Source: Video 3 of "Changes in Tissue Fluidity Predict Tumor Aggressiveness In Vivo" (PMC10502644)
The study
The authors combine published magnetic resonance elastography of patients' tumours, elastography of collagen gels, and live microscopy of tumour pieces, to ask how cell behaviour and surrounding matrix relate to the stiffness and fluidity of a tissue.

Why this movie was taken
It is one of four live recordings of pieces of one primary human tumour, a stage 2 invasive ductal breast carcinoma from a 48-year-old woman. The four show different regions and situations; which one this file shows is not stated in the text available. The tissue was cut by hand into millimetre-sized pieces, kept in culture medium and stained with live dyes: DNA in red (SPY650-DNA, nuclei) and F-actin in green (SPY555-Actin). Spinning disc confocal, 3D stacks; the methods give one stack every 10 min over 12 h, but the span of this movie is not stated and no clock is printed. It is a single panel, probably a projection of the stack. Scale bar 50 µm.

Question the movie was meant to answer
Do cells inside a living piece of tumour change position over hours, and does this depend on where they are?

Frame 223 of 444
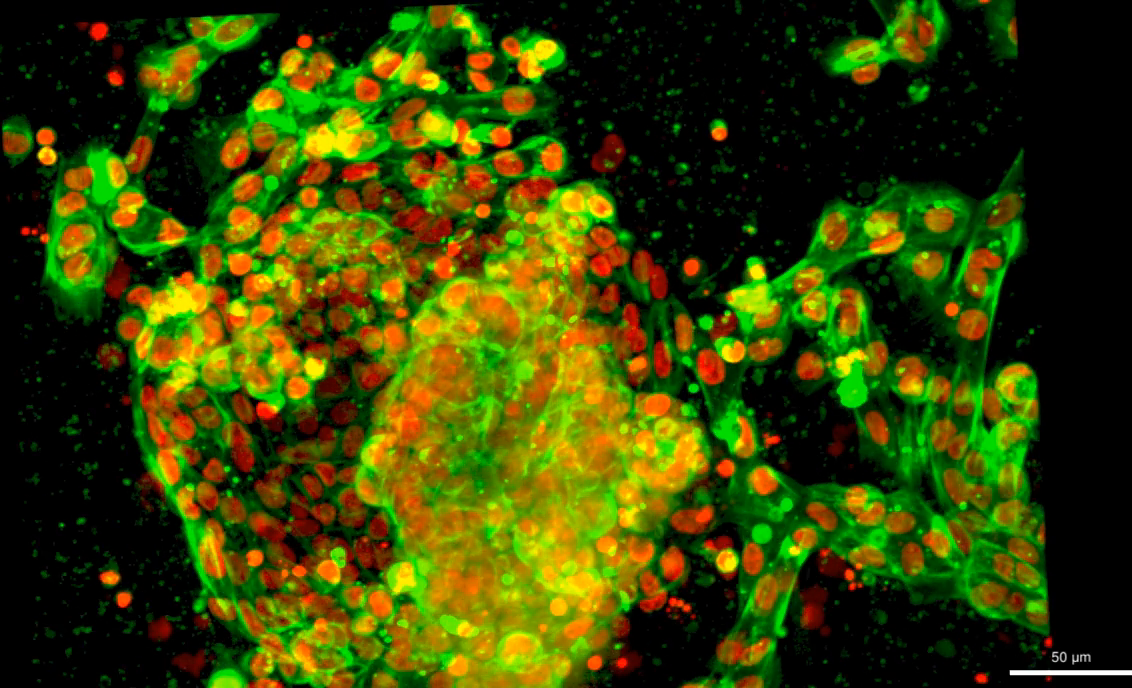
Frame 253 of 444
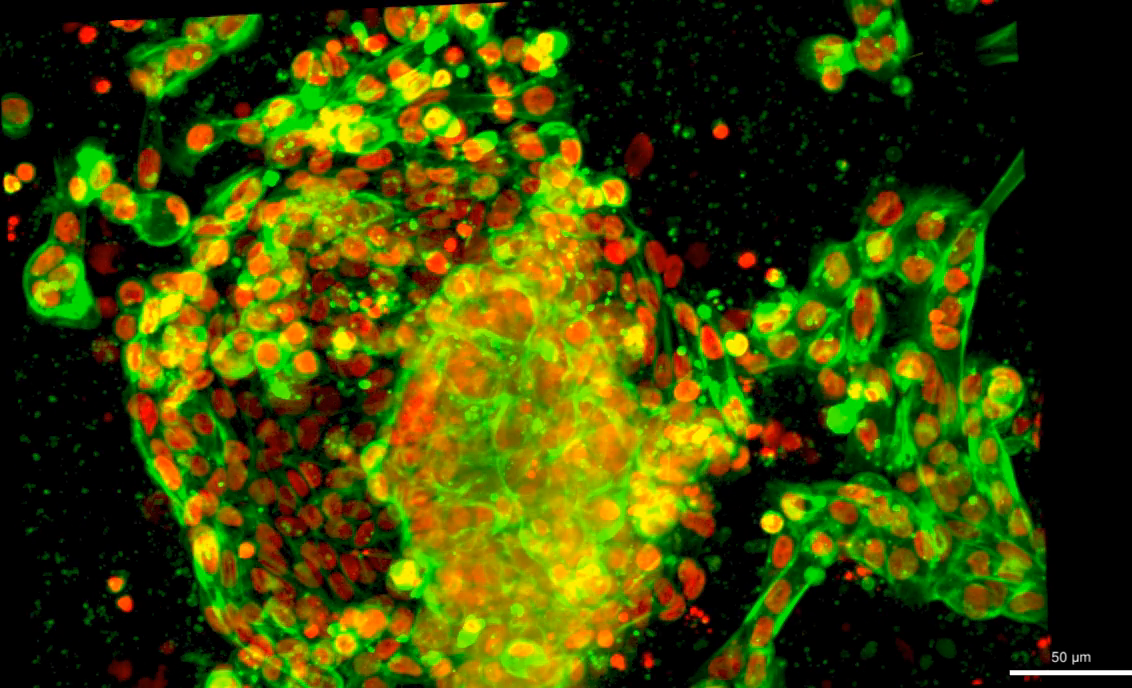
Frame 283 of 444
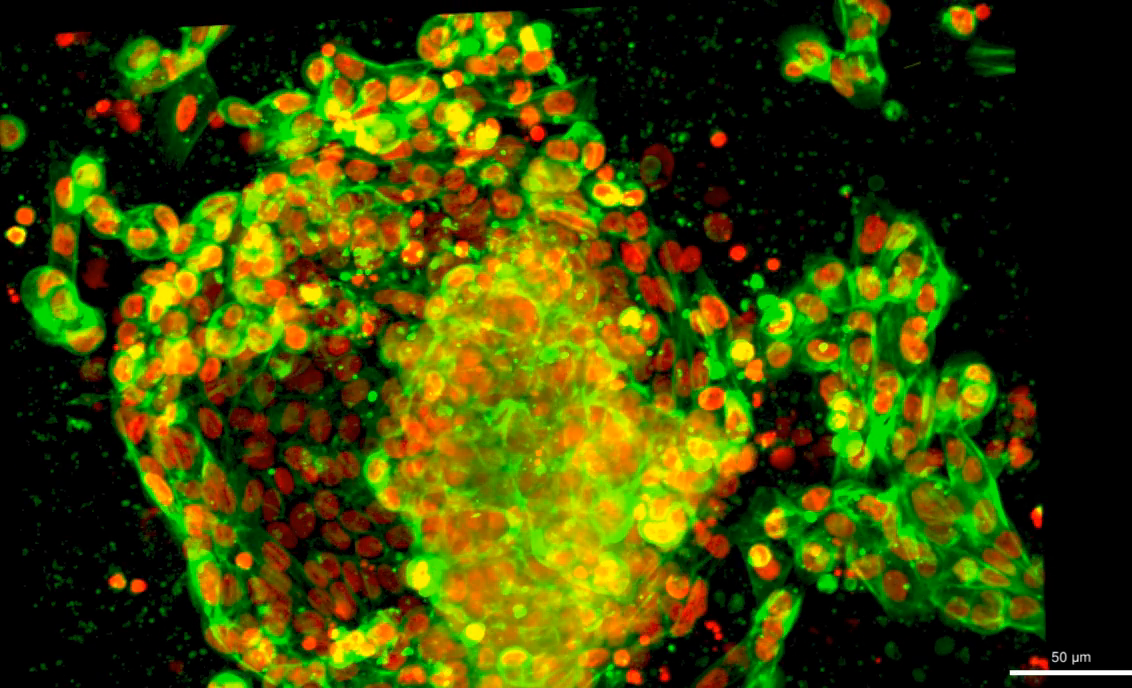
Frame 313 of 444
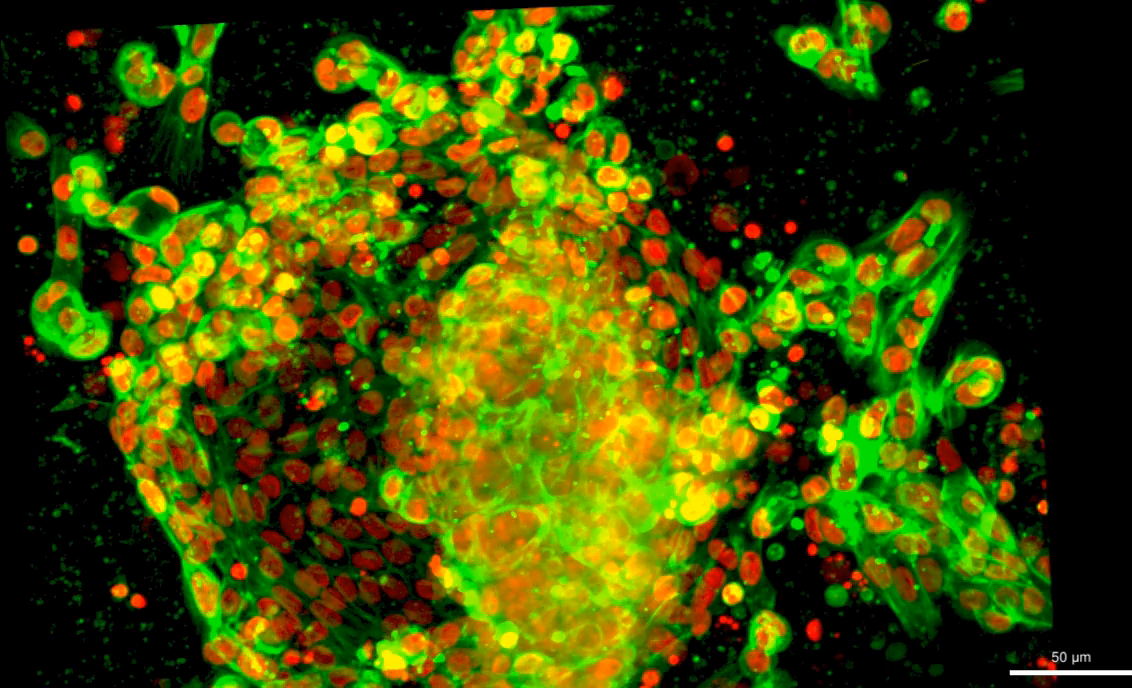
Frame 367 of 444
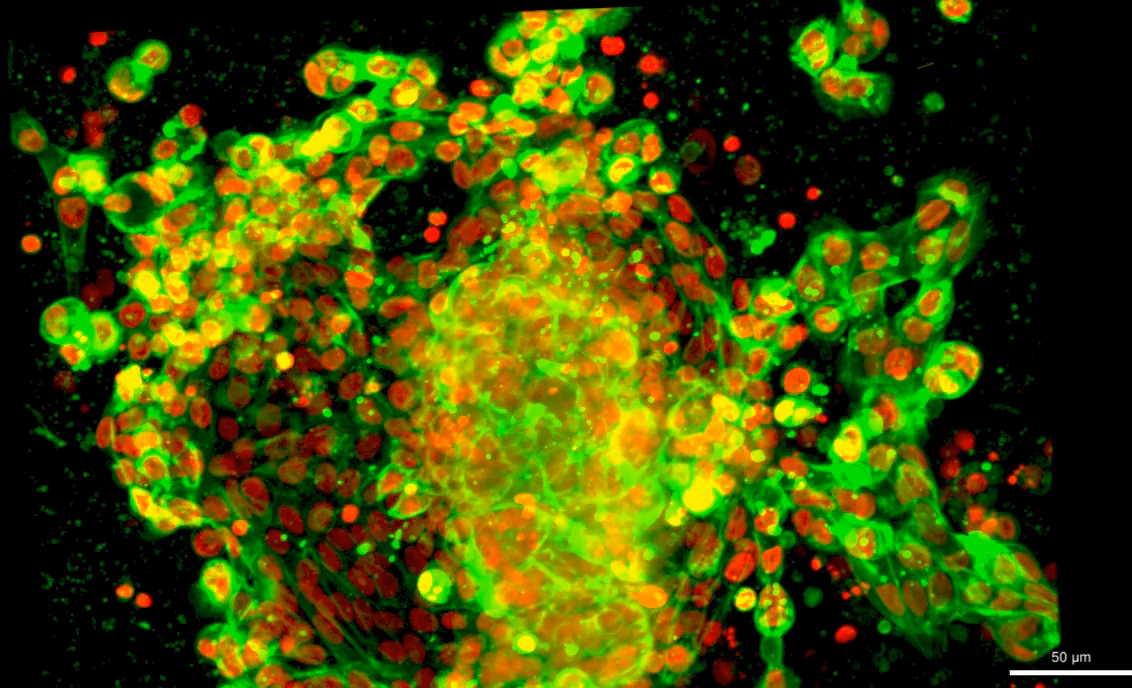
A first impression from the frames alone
Signet-ring-like compartment that swells, shrinks, swells again and collapses; possible cell-in-cell or lumen cycle. Frames show a smooth, round, F-actin-poor compartment with an F-actin rim, wider than a nucleus, that flattens one nucleus into a crescent. It is large at 238-276, reduced at 283, large again by 301 and gone by about 388. A second, round nucleus lies at or inside its border in 326-363, shortly before the loss. Known: crescent host nuclei occur in entosis and other cell-in-cell structures, in vacuolated or signet-ring cells and beside intracellular lumina; lumina and vacuoles can inflate and discharge repeatedly. Inference: the shrinkage at 283, when a neighbouring long cell lost its anchor and snapped onto the chain, could be mechanical emptying, and the final loss a rupture, discharge or entry of another cell. A reversible pressure-driven compartment in a tension-bearing chain is not explained by the background.

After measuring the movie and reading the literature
A detached tumour cell balloons around a clearing
In one cell of one living breast tumour explant, a flat cell rounds into a ball 21-24 µm wide whose centre slowly becomes poor in actin while its nucleus is pressed to one side; the reported emptying, refilling and collapse were not borne out.

The deciding tests cannot be run: there are no z-sections and no membrane, fluid or viability label, so neither a vacuole nor a swallowed cell can be proved. Everything below rests on one object in one movie.

Cells that have spread beside this breast tumour explant retract into the mass. In a chain at the upper left, one flat, angular cell with stress fibres becomes a ball over about 20 min (T38-40, f229-246). Its interior then grows poorer in F-actin for about 90 min and stays so, while the rim signal is steady. The signet-ring-like look is real: a circle of 20.5-23.8 µm fits at 23 of 23 time points, and its rim beats 50 of 50 control positions in 6 of 6 frames tested up to T62.

The proposed cycle is not supported. The "shrunken" state is one time point. A nucleus with its own actin outline then lies across the core, half of which is covered by red, and the fitted outline is 21.3 µm as before. Most likely the long neighbour recoiled across it. Two measurements go the other way: the interior was brighter even away from that nucleus at T47, and the outline was flattened at T48. A brief indentation is possible; emptying and refilling is unlikely, about 5%. Nor is a collapse seen. The ring is recognisable by eye at f381-387, then covered; from T63, 0 of 6 frames beat controls, so its fate is unknown.

The second nucleus lies inside the rim at 10, at the rim at 2 and outside at 3 of 15 time points, with an actin wall between it and the core when outside. Overlap in depth is the simplest reading. Raised green over it when inside, and a second nucleus within or over the flat cell's outline at T34-38, keep cell-in-cell and two-cell explanations open. The bent nucleus is weak evidence for any of them, because it was already curved at f142-190.

The best reading, about 50%, is rounding followed by one large vacuole; clear swollen cytoplasm is next, about 25%. Profiles through the nucleus show no inner actin peak like the rim's at T49-61, though T45 has a bump. Cause is untested.

Giant single vacuoles in detached mammary cells are already described, as is rounding on adhesion loss. The source passages, Figure 3 and supplement text do not mention the event; supplementary Figures F2 and F3 were not viewed. The other movies were seen at three frames each and are no fair test. This is, at most, one modest new example of a known kind.

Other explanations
1. Rounded or swollen cell with clear cytoplasm and no vacuole, about 25%. For: follows loss of spreading; diameter drifts from about 21 to 23-24 µm between T40-46 and T56-61, within reach of slow swelling. Against: strong nuclear flattening; the clear area grows more than the outline. Not separable with these labels.
2. Cell-in-cell (entosis), about 10%. For: bent host nucleus, detachment, second nucleus inside the rim at 10 of 15 points, raised green over it, and inner cells can leave. Against: outside at 3 of 15 with an actin wall between; the dark space appears from T40, before this nucleus lies in it at T49. That last argument is weakened because a second nucleus lay within or over the same outline at T34-38. A neighbour above or below would look the same.
3. Lumen between two cells, about 5%. For: two nuclei on roughly opposite sides. Against: no clear inner actin belt.
4. Real emptying and refilling, as first proposed, about 5%. For: interior brighter at T47 even away from red; flattened at T48. Against: one time point, with a nucleus across the core and an unchanged outline fit.
5. Gap between several cells, about 3%. Against: smooth continuous rim; interior green about 40, outside near 0-15 in open places.
6. Dead swelling cell, about 2%. Against: nucleus keeps its form for about 3.7 h. No viability label.

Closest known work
Nearest: PMC11542918 (opened in part). Detached MCF-10A mammary cells occasionally contain one giant vacuole filling almost the whole cytoplasm, distinguished from entotic vacuoles; F-actin disruption promotes it, and primary mammary cells were also tested. Same: mammary cells, lost attachment, one huge clear space. Differs: suspended cultures there; here an untreated patient explant, a cell still tethered, an intact F-actin rim (which does not match actin disruption), and vacuole unproven. Occurrence without an actin drug is not new. What is left as new: one possible live example in a patient explant.
PMC5624876 (opened): entosis in attached A431 and MCF7; crescent nucleus; inner cell exits in 4 of 13 MCF7. Here entry of a whole cell is not shown.
PMC7563411 (opened): review; crescent nucleus, large vacuole, escape.
PMC10165398 (opened): adhesion loss gives actomyosin-driven rounding in HeLa; resembles the first step only.
PMC10280868 (opened): fixed breast cancers with signet-ring cells; no dynamics.
PMC5505699 (opened): mitotic entosis.
PMC4329815 (abstract only): methuosis.

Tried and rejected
Rupture or discharge at f388: no abrupt event seen; ring recognisable by eye at T63-64, then covered. Following the ring to the end: failed, 0 of 6 frames from T63 beat controls. A similar ring at T68-70 is therefore not counted.
Automated search for other empty rings: flagged gaps, small cells and multi-cell outlines; two regions were re-examined without an equal example, the rest not; no frequency claimed.
Area of the flat cell before rounding: not measured, so no volume gain is claimed.
Outline radii by angle: several rays jump to neighbouring rims; at T47, nine of twelve lie at 21.0-26.5 px, which agrees with the circle, but this is not independent proof.
Not run: z-section check, bleaching control beyond the steady rim, full viewing of the other movies.

